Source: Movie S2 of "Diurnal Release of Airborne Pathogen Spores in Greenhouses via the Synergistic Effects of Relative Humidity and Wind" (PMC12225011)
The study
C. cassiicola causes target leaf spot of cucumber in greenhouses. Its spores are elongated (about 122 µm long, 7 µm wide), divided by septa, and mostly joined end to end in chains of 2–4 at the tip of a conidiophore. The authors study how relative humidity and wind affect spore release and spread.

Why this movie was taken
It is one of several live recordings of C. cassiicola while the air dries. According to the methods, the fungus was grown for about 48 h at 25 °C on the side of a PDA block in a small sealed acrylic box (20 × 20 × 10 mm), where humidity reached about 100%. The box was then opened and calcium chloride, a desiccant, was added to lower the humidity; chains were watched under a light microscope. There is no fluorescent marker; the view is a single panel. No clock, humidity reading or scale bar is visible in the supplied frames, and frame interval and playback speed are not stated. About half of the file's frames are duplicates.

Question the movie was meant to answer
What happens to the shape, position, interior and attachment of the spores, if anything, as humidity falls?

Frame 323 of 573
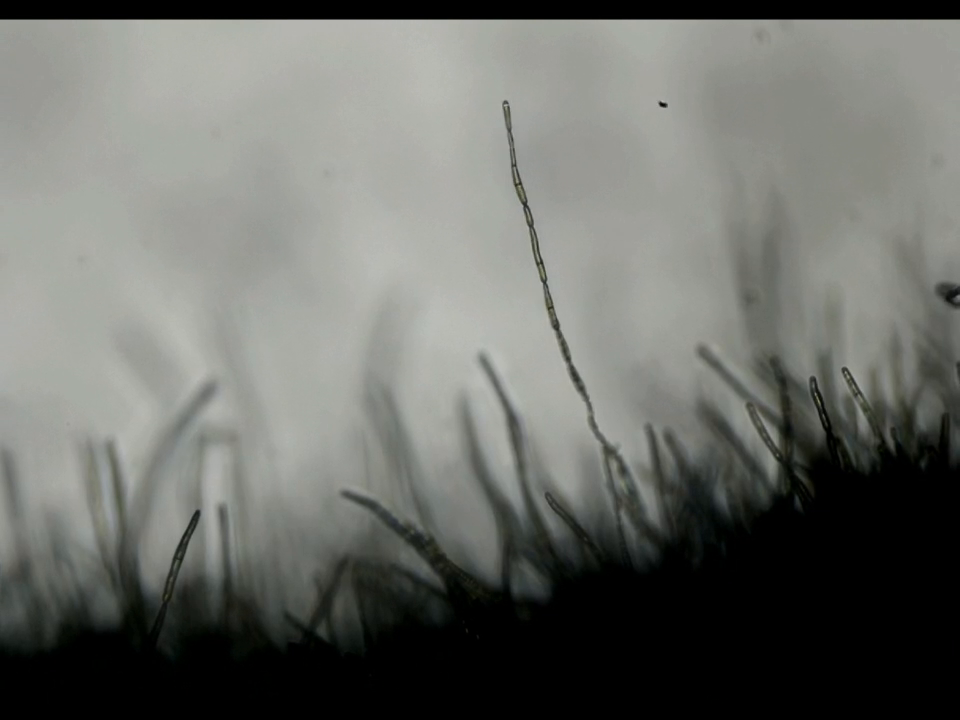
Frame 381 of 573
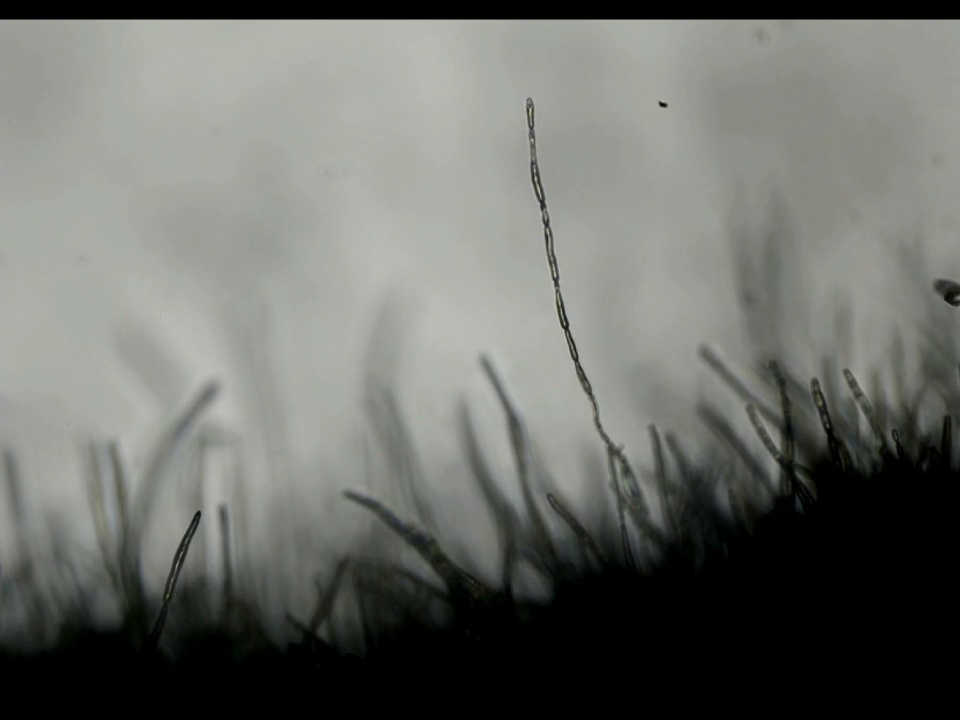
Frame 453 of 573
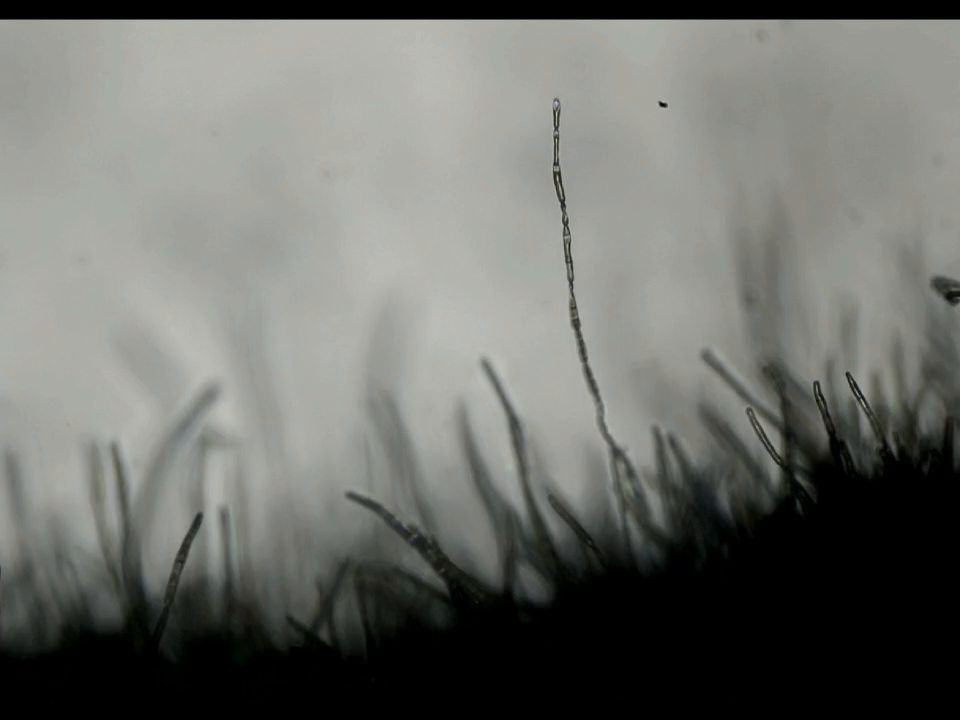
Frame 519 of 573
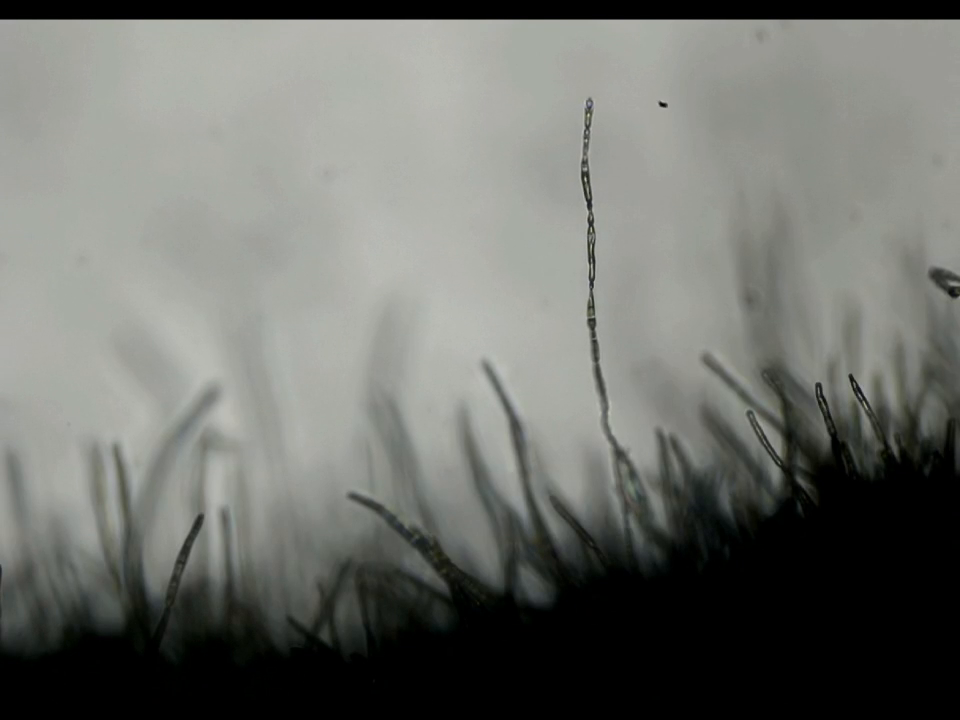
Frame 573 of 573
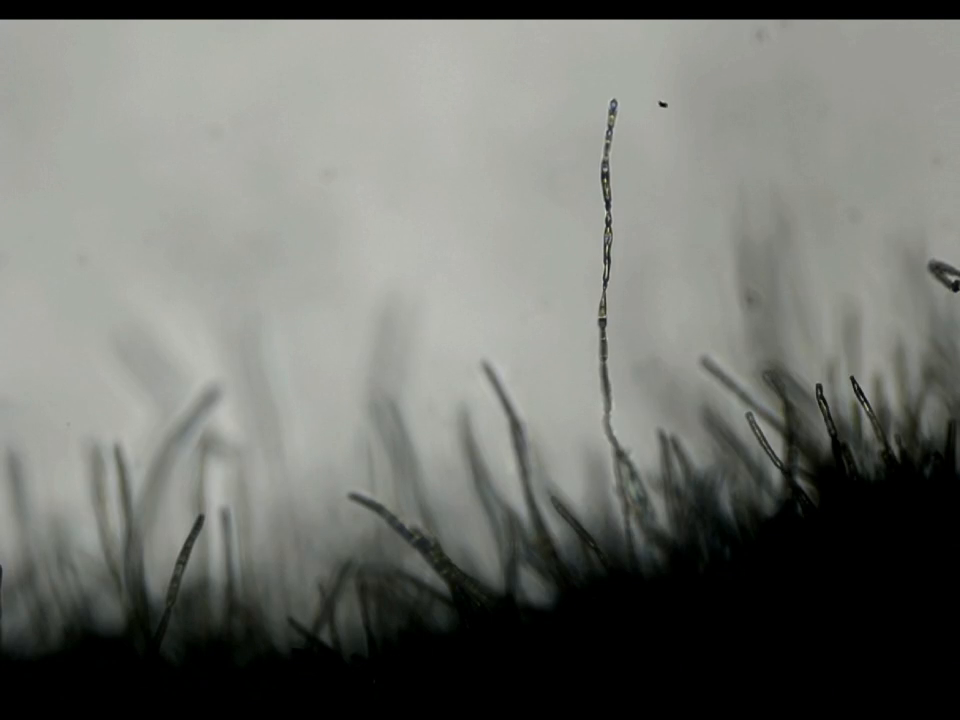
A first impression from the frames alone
Neighbouring compartments pinch and broaden in alternation, giving a twisted-ribbon form. Seen: a short upper compartment and a waist lower down narrow while parts between them keep or gain width, and the pattern survives several focus changes. By 540-573 the middle conidia look like ribbons with alternating broad and narrow faces. Inference: a thin-walled tube held open by stiff septa loses volume by flattening, and adjacent cells may flatten in different planes, so one is seen edge-on and the next face-on. This would store elastic energy and could apply torque to junctions. The alternative is uniform flattening plus twisting of the chain.

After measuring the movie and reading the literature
Drying spore chain narrows and bulges in alternation
As the air dries, parts of one fungal spore chain become thinner in the picture while a part right between them becomes wider than it was at the start, which fits a tube going flat better than even shrinkage, although no cross-section was seen.

The tests that would decide the geometry, cross-sections or a focus series followed by rewetting, cannot be run on this movie. What follows is therefore a width measurement and the reading it best supports.

A chain of Corynespora conidia is a row of septate tubes. When such a tube dries it loses volume, and it may shrink evenly, neck between its septa, or go flat.

The first reader's observation holds, in one chain. After straightening it and measuring edge-to-edge width along it, neighbouring zones move in opposite directions. The short upper compartment falls from 7.6 to 3.5 px and the taper below the middle conidium from 5.9 to 3.05 px, while the shoulder of the middle conidium rises from 6.45 to 8.3 px, above anything measured on that conidium at the start. Variation of width along the chain rises from 0.16 to 0.26. Of 12 windows, 5 narrow and 5 widen after frame 321, but only the shoulder clearly exceeds its starting width; the other widenings are a refocus step, sliding waists, or recovery to the starting value. Much of the two large narrowings also coincides with refocus or jerk steps. The shoulder does not: it rises smoothly from about frame 325. Waists at junctions are present in frame 1, and narrowing begins near frame 240.

In Movie 1 one conidium becomes a broad blade with a sharp waist: 20.4 to 7.5 px at the waist, 20 to 24-26 px in the middle, though without a fully moist baseline. In Movie 3 the stalk turns from a uniform rod (variation 0.07) into alternating stretches (0.22), mainly by narrowing; its conidium does not. The hanging chain in Movie 1 shows no clear ribbon.

A round tube that simply shrinks cannot widen anywhere. Flattening can widen its broad face up to about 1.57 times; the gain seen is 1.29-1.35. I therefore favour flattening, and, less firmly, a broad face that turns along the chain. All-round necking between septa remains a serious rival, because bright cross-bands, probably septa, sit in some broad zones and the Movie 3 stalk hardly widens. That adjacent cells flatten in separate planes, store energy or apply torque is untested; change also occurs inside single conidia, where continuous twist would look the same.

The paper describes wrinkling, twisting and concave deformation, and Fig 2C shows a spore with one end collapsed. In what I read it gives no widths and no local broadening; its nano-CT figure S6 could not be opened. Lichen hyphae are known to flatten completely on drying. What remains new is a live, measured example of this kind of collapse in one conidial chain.

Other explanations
1. Septa or stiff rings hold the tube open and the cells between neck in all round, with no flattening or twist (about 25%). For: bright cross-bands in some broad zones; in Movie 3 the maximum hardly rises. Against: the Movie 2 shoulder exceeds its own starting width.
2. One continuously twisted flat tube, versus separate cells flattened in independent planes: both lie within the flattening account and are not separable here. Change inside a conidium with no visible septum at the transition mildly favours continuous twist.
3. Focus or halo as the whole cause (about 10%). For: refocus steps carry much of the narrowing in two zones and most of the low-end widening. Against: smooth trends between steps, opposite signs side by side, alternation in two other movies.
4. Compression or duplicated frames (under 3%): small steps about every 30 frames.
5. Tilt as the chain swings upright: alters apparent length, not widths in opposite directions.

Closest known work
Nearest opened: PMC12225011 (source, passages). Same movies; reports wrinkling, twisting and concave deformation on drying. Left as new: measured opposite width changes along one chain, with one zone ending wider than at the start.
PMC12536064 (opened in passages): low-temperature SEM of lichens; hyphae gradually shrink until completely flattened, with flattened portions along their length. Same: drying fungal tubes flatten. Differs: lichen hyphae, fixed frozen states, no conidia, no live alternation.
PMC3034994 (abstract only): collapsed 'twisted ribbon' hyphae in zygomycosis; similar shape, different setting and cause.
PMC9867426 (abstract only): white Venturia conidia wrinkled when dry.
The older work on drying-driven discharge cited by the source (its refs 8, 28, 29) was not available to read.

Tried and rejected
Arc length as a shrinkage measure: the trace was clipped at fixed image rows while the chain swings upright. First waist tracking: it jumped to another minimum (J3 by frame 425, J1 by 519), replaced by frame-to-frame registration; waists still slide along fixed windows, so the junction widenings are not used. The lower-end widening (133-140) was dropped as evidence because most of it is one refocus step. Movie 1 before frame 211 was dropped because condensation drops corrupt the edges, which also removes a fully moist baseline. Movie 5 colour bands were not counted. Not tested: timing of the width changes against the chain's swing.

